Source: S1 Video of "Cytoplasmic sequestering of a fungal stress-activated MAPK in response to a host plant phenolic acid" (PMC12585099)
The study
The authors work on Cochliobolus heterostrophus, the fungus that causes southern corn leaf blight of maize. They ask how its stress-activated MAP kinase Hog1 responds to ferulic acid, a phenolic compound abundant in the host plant, using fluorescent protein fusions, proteomics and mutants.

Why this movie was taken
It is the solvent control for a matching ferulic acid movie. Living, unfixed hyphae express two fusion proteins: Hog1:GFP (green) and Puf2:tdTomato (red; Puf2 is a predicted RNA-binding protein). The growth medium was replaced with complete medium containing DMSO, the solvent for ferulic acid, with no ferulic acid. Single panel, both channels overlaid; the methods describe spinning disk confocal imaging with a 100x objective. One frame every 10 min after the medium change, 7 frames; the printed clock runs from 0 to 1 h. Scale bar 5 µm. There is no nuclear or other organelle marker.

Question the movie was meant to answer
How are the Hog1 and Puf2 signals distributed in the hyphae under solvent alone, and does either distribution or brightness change over the hour?

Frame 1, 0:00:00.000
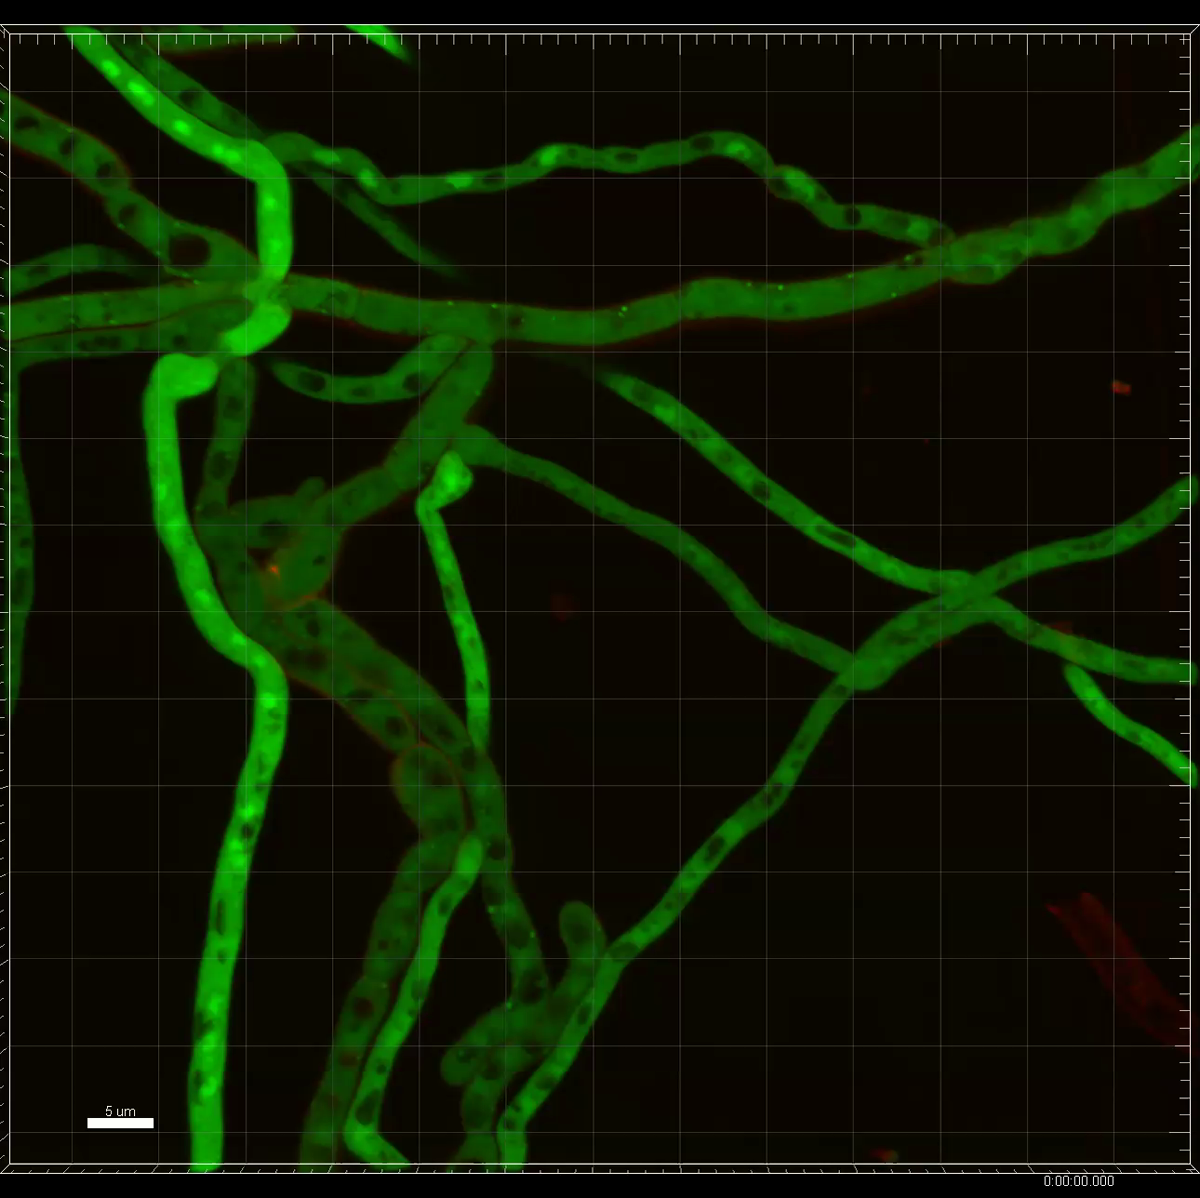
These are multinucleate, branching hyphae of *C. heterostrophus*, living tubes in which cytoplasm flows around vacuoles and is divided by perforated septa. Hog1 is the last kinase of a stress cascade: in yeast and other fungi, upstream kinases phosphorylate it and it accumulates in nuclei, where it alters transcription, while part of it acts in the cytoplasm. Puf proteins typically bind mRNA 3′ untranslated regions and control transcript stability, translation or localization; Puf2's role here is only predicted. The movie tests whether DMSO and the medium change alone redistribute either protein, so that any ferulic acid effect can be judged against it.

At the start, Hog1:GFP fills the cytoplasm of nearly every hypha and is excluded from compartments that are probably mostly vacuoles, some round but many elongated along the hypha. Its level differs strongly between hyphae, perhaps through differences in expression, age or physiological state, or partly through focal depth. Several hyphae, especially the brightest and a thin winding one, also hold spaced, brighter oval bodies that could be nuclei, but no marker confirms this. A few older-looking, wider hyphae carry tiny Hog1 puncta. Puf2:tdTomato is weak, following the margins of the wide hyphae, with one brighter spot and a cross-wall-like line where wide hyphae meet; one hypha-like remnant lacking Hog1 may simply be autofluorescent and dead.

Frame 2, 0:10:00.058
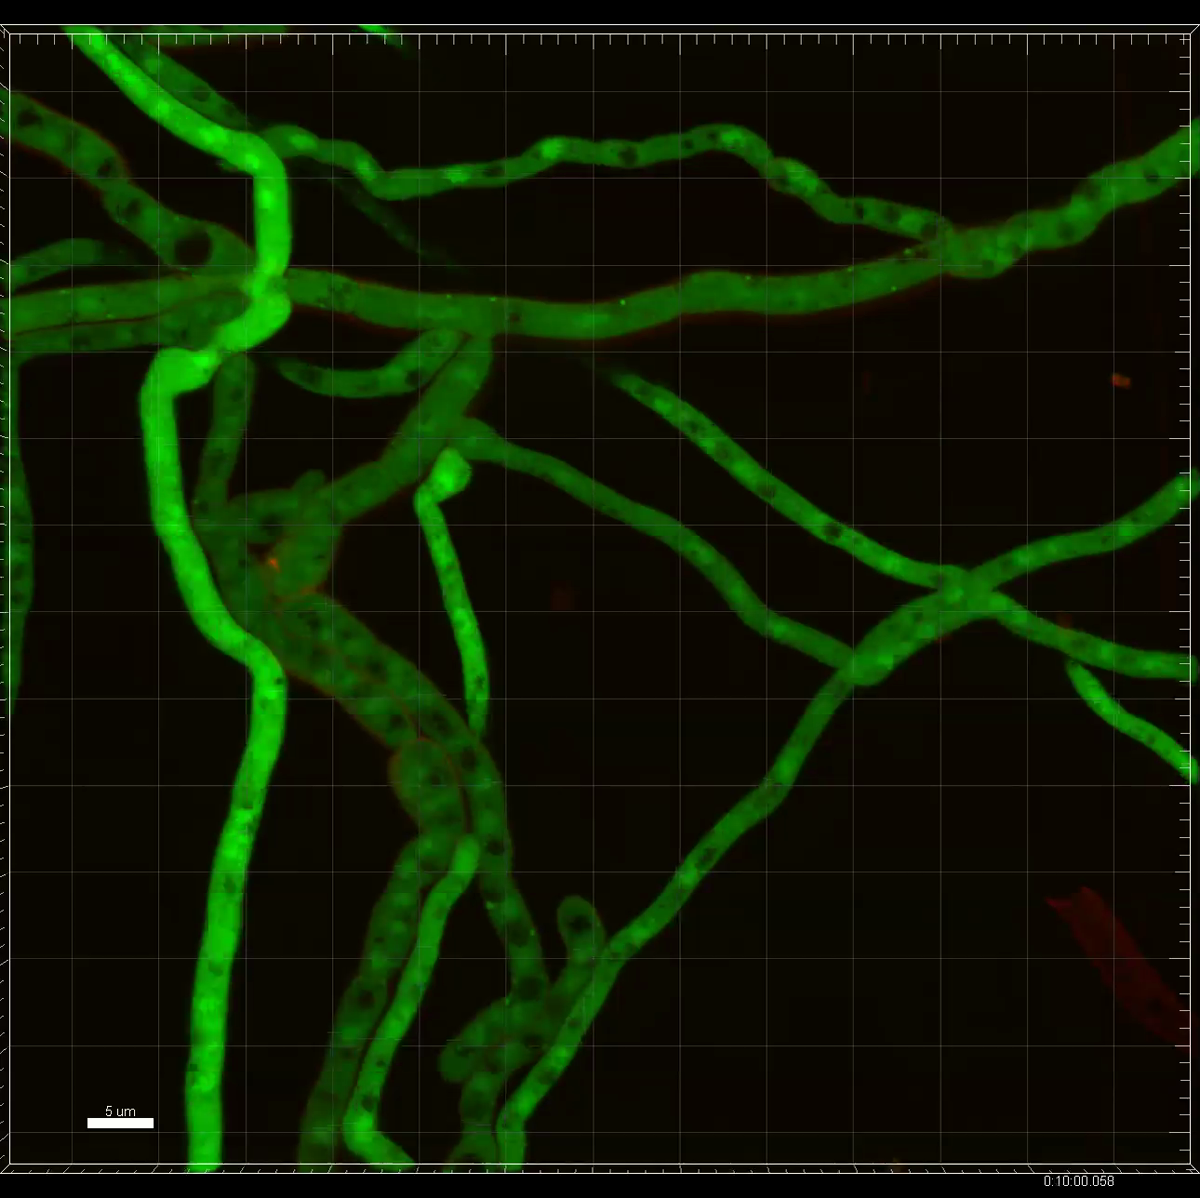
Ten minutes in solvent leaves Hog1:GFP mainly in the cytoplasm, but the oval Hog1-rich bodies change in opposite directions in different hyphae. In the brightest hypha they stand out less. In the paired wide hyphae, bodies hardly visible at the start now form a clear series, their excess over the surrounding cytoplasm rising from about 1.4-fold to 1.6-fold, and more also appear in the long diagonal hypha. If these are nuclei, Hog1 may be entering some and leaving others as hyphae adjust to the fresh medium. However, the whole field has shifted by about 0.4 µm and a neighbouring branch has left focus, so a changed optical section could bring bodies into view in some hyphae and out of it in others.

The thin winding hypha keeps its row of bodies. Most lie within about 1 µm of their earlier sites, but the one nearest the brightest hypha has moved about 2 µm, as nuclei can in streaming cytoplasm.

The Hog1-excluding compartments have changed too: several elongated ones are shorter, and the one in the short side branch is smaller and darker, consistent with mobile, reshaping vacuoles. Hog1 puncta persist near the edge of the wide hypha. Puf2:tdTomato remains weak and marginal, with no new granules.

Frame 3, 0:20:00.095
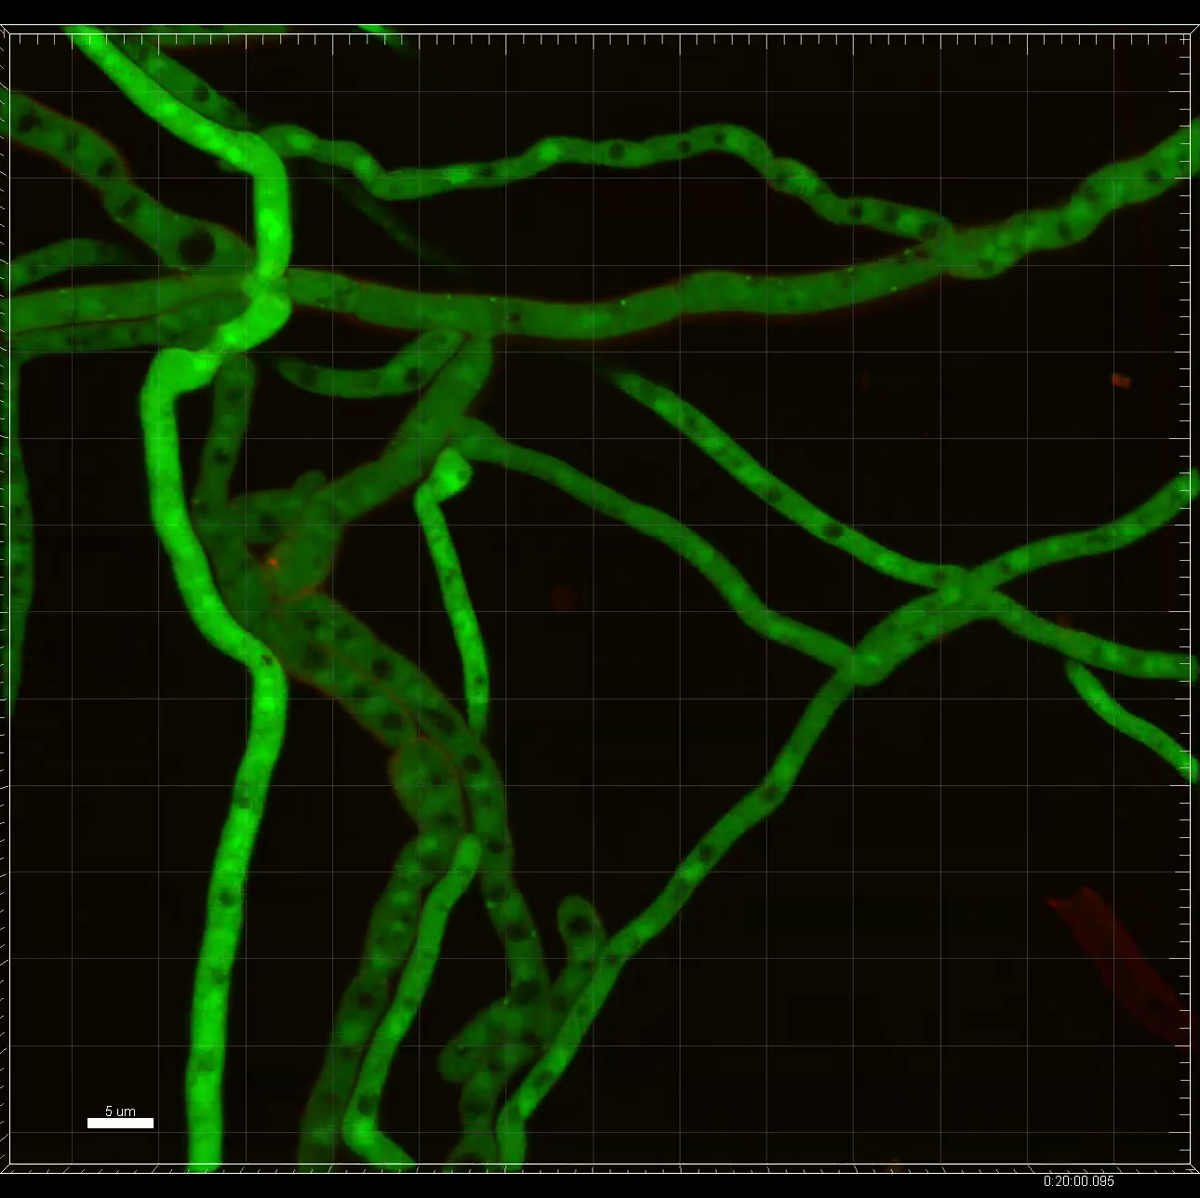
Twenty minutes in solvent still leaves most Hog1 in the cytoplasm: Hog1:GFP remains throughout it, and the brightest and dimmest hyphae keep their relative levels. The oval Hog1-rich bodies that came into view in the paired wide hyphae persist and stand out slightly more, while those in the thin winding hypha hold their sites with slightly less contrast. In the upper segment of the brightest hypha, a single large body now lies where two smaller ones were spaced apart, probably because two bodies drifted together. These local, opposing changes are not a network-wide move of Hog1 into possible nuclei.

The Hog1-excluding compartments are also active. In the paired wide hyphae and the brightest hypha, many now look rounder and better defined, and some have shifted. Vacuoles may be rounding, fusing or drifting, but sharper focus could contribute.

Hog1 puncta near the margins of a wide hypha hold their positions while neighbouring vacuoles change, so they are probably tethered near the cortex rather than carried by streaming. The short side branch has not visibly lengthened. Puf2:tdTomato stays faint and marginal, without new granules.

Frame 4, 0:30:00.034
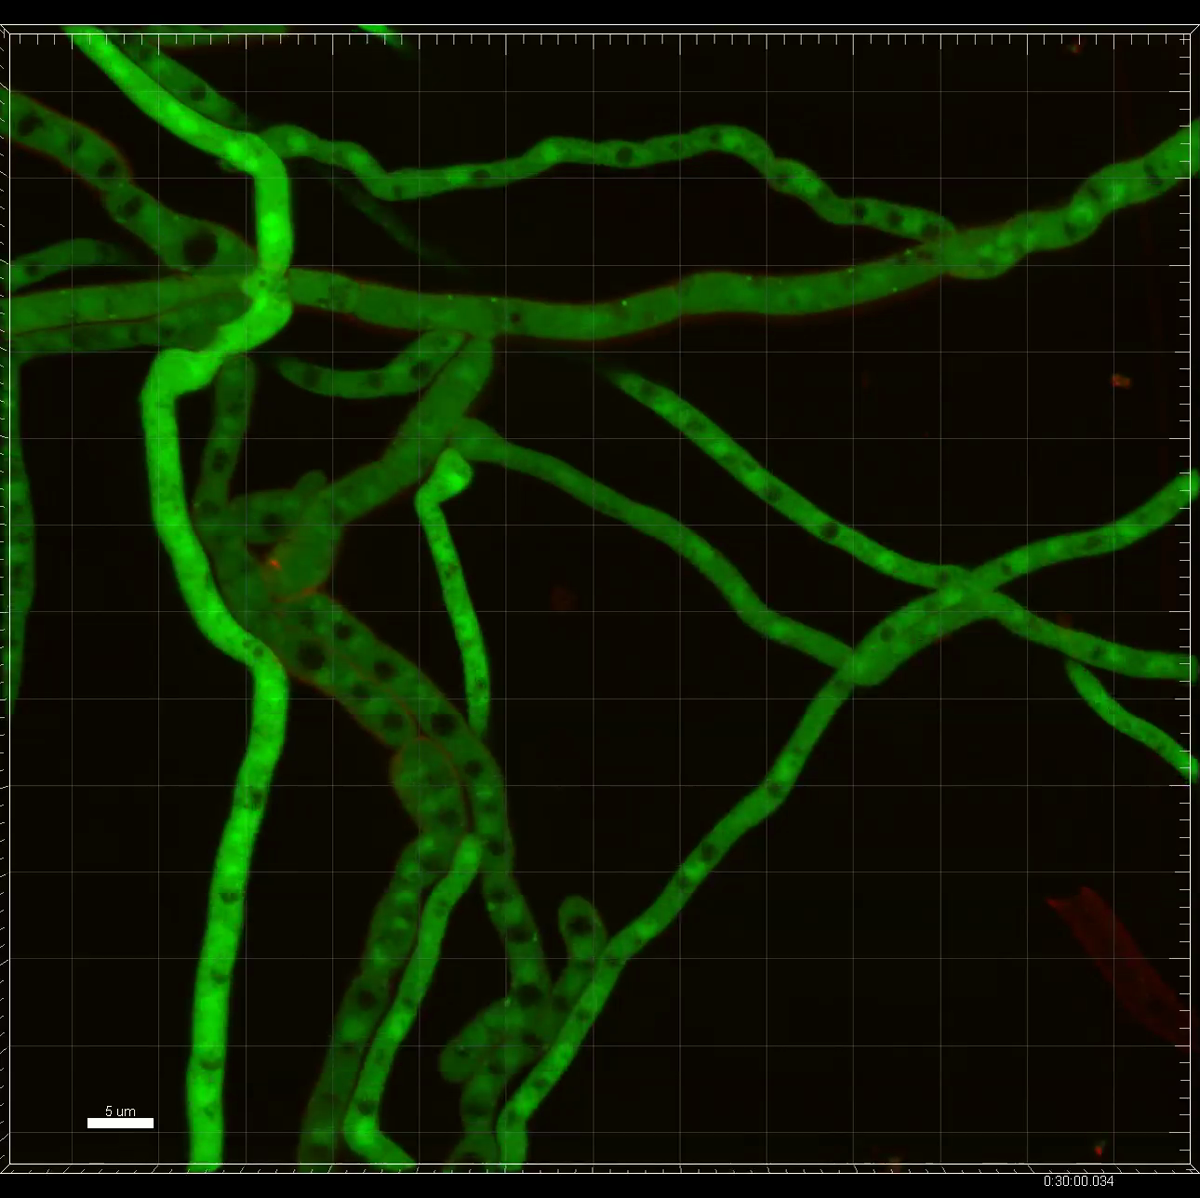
Half an hour into solvent, Hog1 has kept its distribution: Hog1:GFP still fills the cytoplasm, bright and dim hyphae keep their ranking, and the thin winding hypha retains its spaced Hog1-rich bodies. In yeast, osmotic stress drives Hog1 into nuclei within minutes and the response then fades, so a brief pulse could fall between these 10-minute samples, but no sustained relocation has occurred.

The vacuole-like compartments continue to remodel. In the paired wide hyphae and the curved branch, several are larger, rounder and darker than before, consistent with swelling or fusion in ageing segments or slow adjustment to the new medium; a small focus change could add to this. The hyphae keep their width, so there is no sign of gross osmotic swelling or shrinkage, and the short side branch and curved branch have not visibly extended.

Cortical Hog1 puncta persist at nearly the same sites, supporting tethering. Puf2:tdTomato remains faint and marginal; the new specks lie outside hyphae and are not evidence of Puf2 granules.

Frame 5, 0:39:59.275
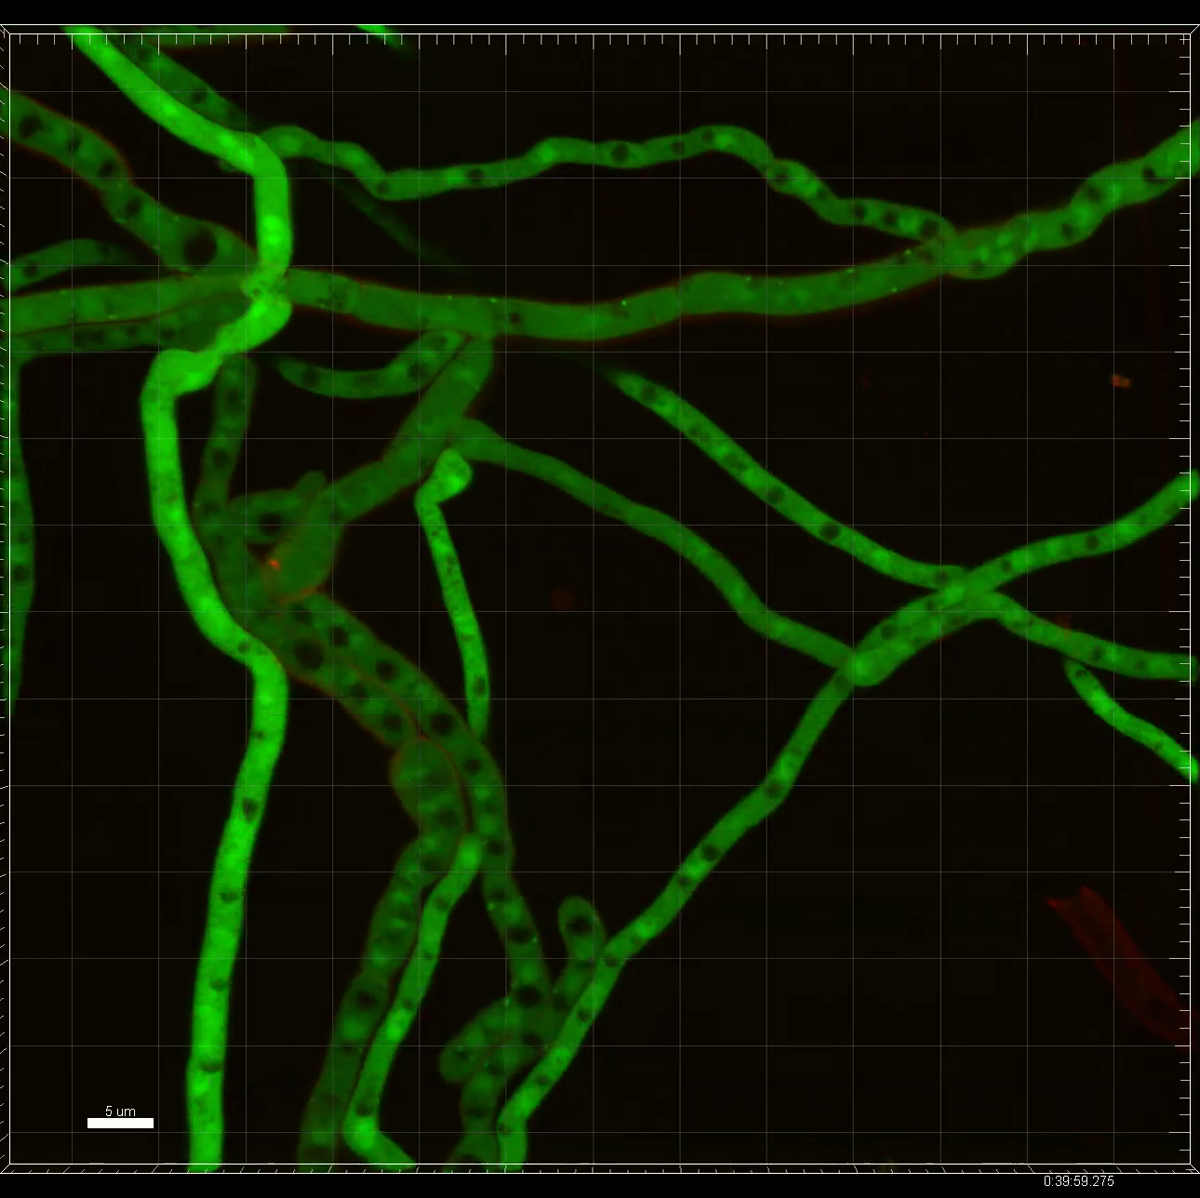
Forty minutes into solvent, Hog1 still shows no network-wide relocation: Hog1:GFP fills the cytoplasm, and the brightest and dimmest hyphae keep their relative levels. In the upper segment of the brightest hypha, the large Hog1-rich body seen ten minutes ago stays in view and stands out a little more, while bodies elsewhere in that hypha change little. The series of bodies in the paired wide hyphae also persists. If they are nuclei, the solvent is holding Hog1 in a steady partition between nucleus and cytoplasm rather than driving a new import; small changes in focus or body position could explain the single gain.

Vacuole-like compartments continue to rearrange locally. Several in the thin winding hypha and the curved branch have shifted or changed shape, and an elongated one in the diagonal hypha has become round, whereas the large one in the wide upper-left hypha, about 2.7 µm across, barely changes. Remodelling therefore differs between segments. Cortical Hog1 puncta largely keep their sites.

Puf2:tdTomato remains faint and marginal, with no new granules. Some specks outside the hyphae have disappeared, as expected of drifting debris.

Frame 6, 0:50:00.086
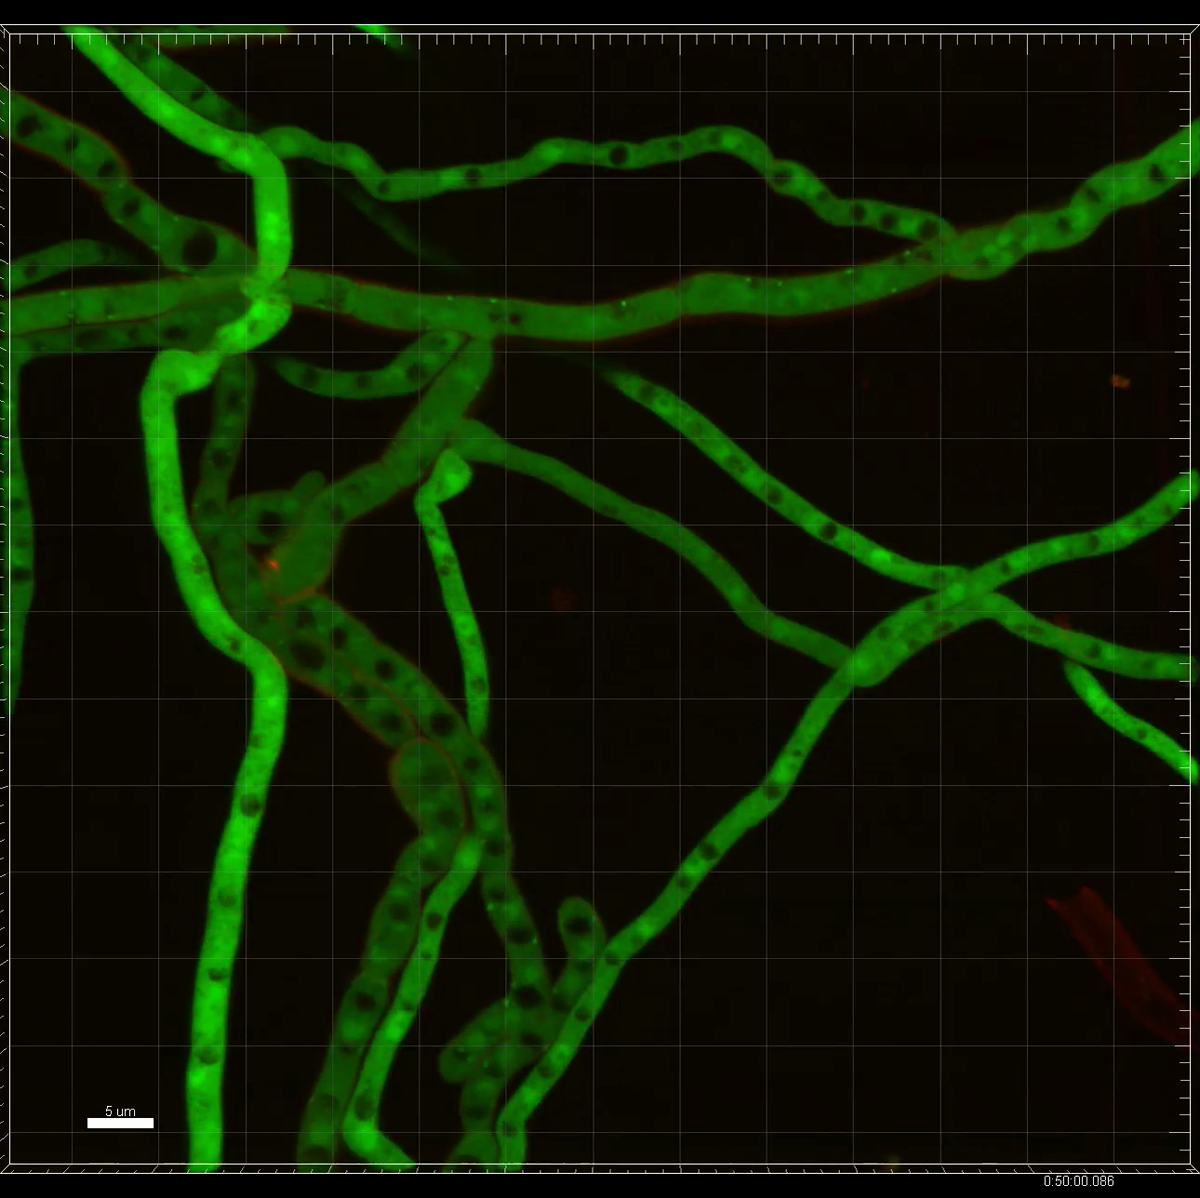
Fifty minutes into solvent, Hog1:GFP still fills the cytoplasm, but the oval Hog1-rich bodies are not all constant. Several in the paired wide hyphae have faded towards the level of the surrounding cytoplasm while others there remain, and one in the thin descending hypha has brightened sharply, from about 1.4 to 1.6 times its surroundings. Possible nuclei could be exchanging Hog1 independently, or moving through the optical section; the opposite signs argue against one stress signal acting on the whole network. Even a steady distribution would not show that Hog1 is inactive, because the fusion reports location rather than phosphorylation, and Hog1 in this fungus already has basal phosphorylation without added stress [PMC7910936].

The vacuole-like compartments keep remodelling, including those in strongly labelled hyphae. In the brightest hypha, one has become rounder at nearly the same site, and two in the winding hypha are much darker. In the narrow branch beside the wide hypha, a fainter compartment near its tip has been replaced by a clear round one slightly further along; it may have drifted, swelled or formed by fusion. The compartment in the short side branch barely changes, and that branch has not visibly lengthened.

Cortical Hog1 puncta keep their sites through this rearrangement, and Puf2:tdTomato stays faint and marginal, without new granules.

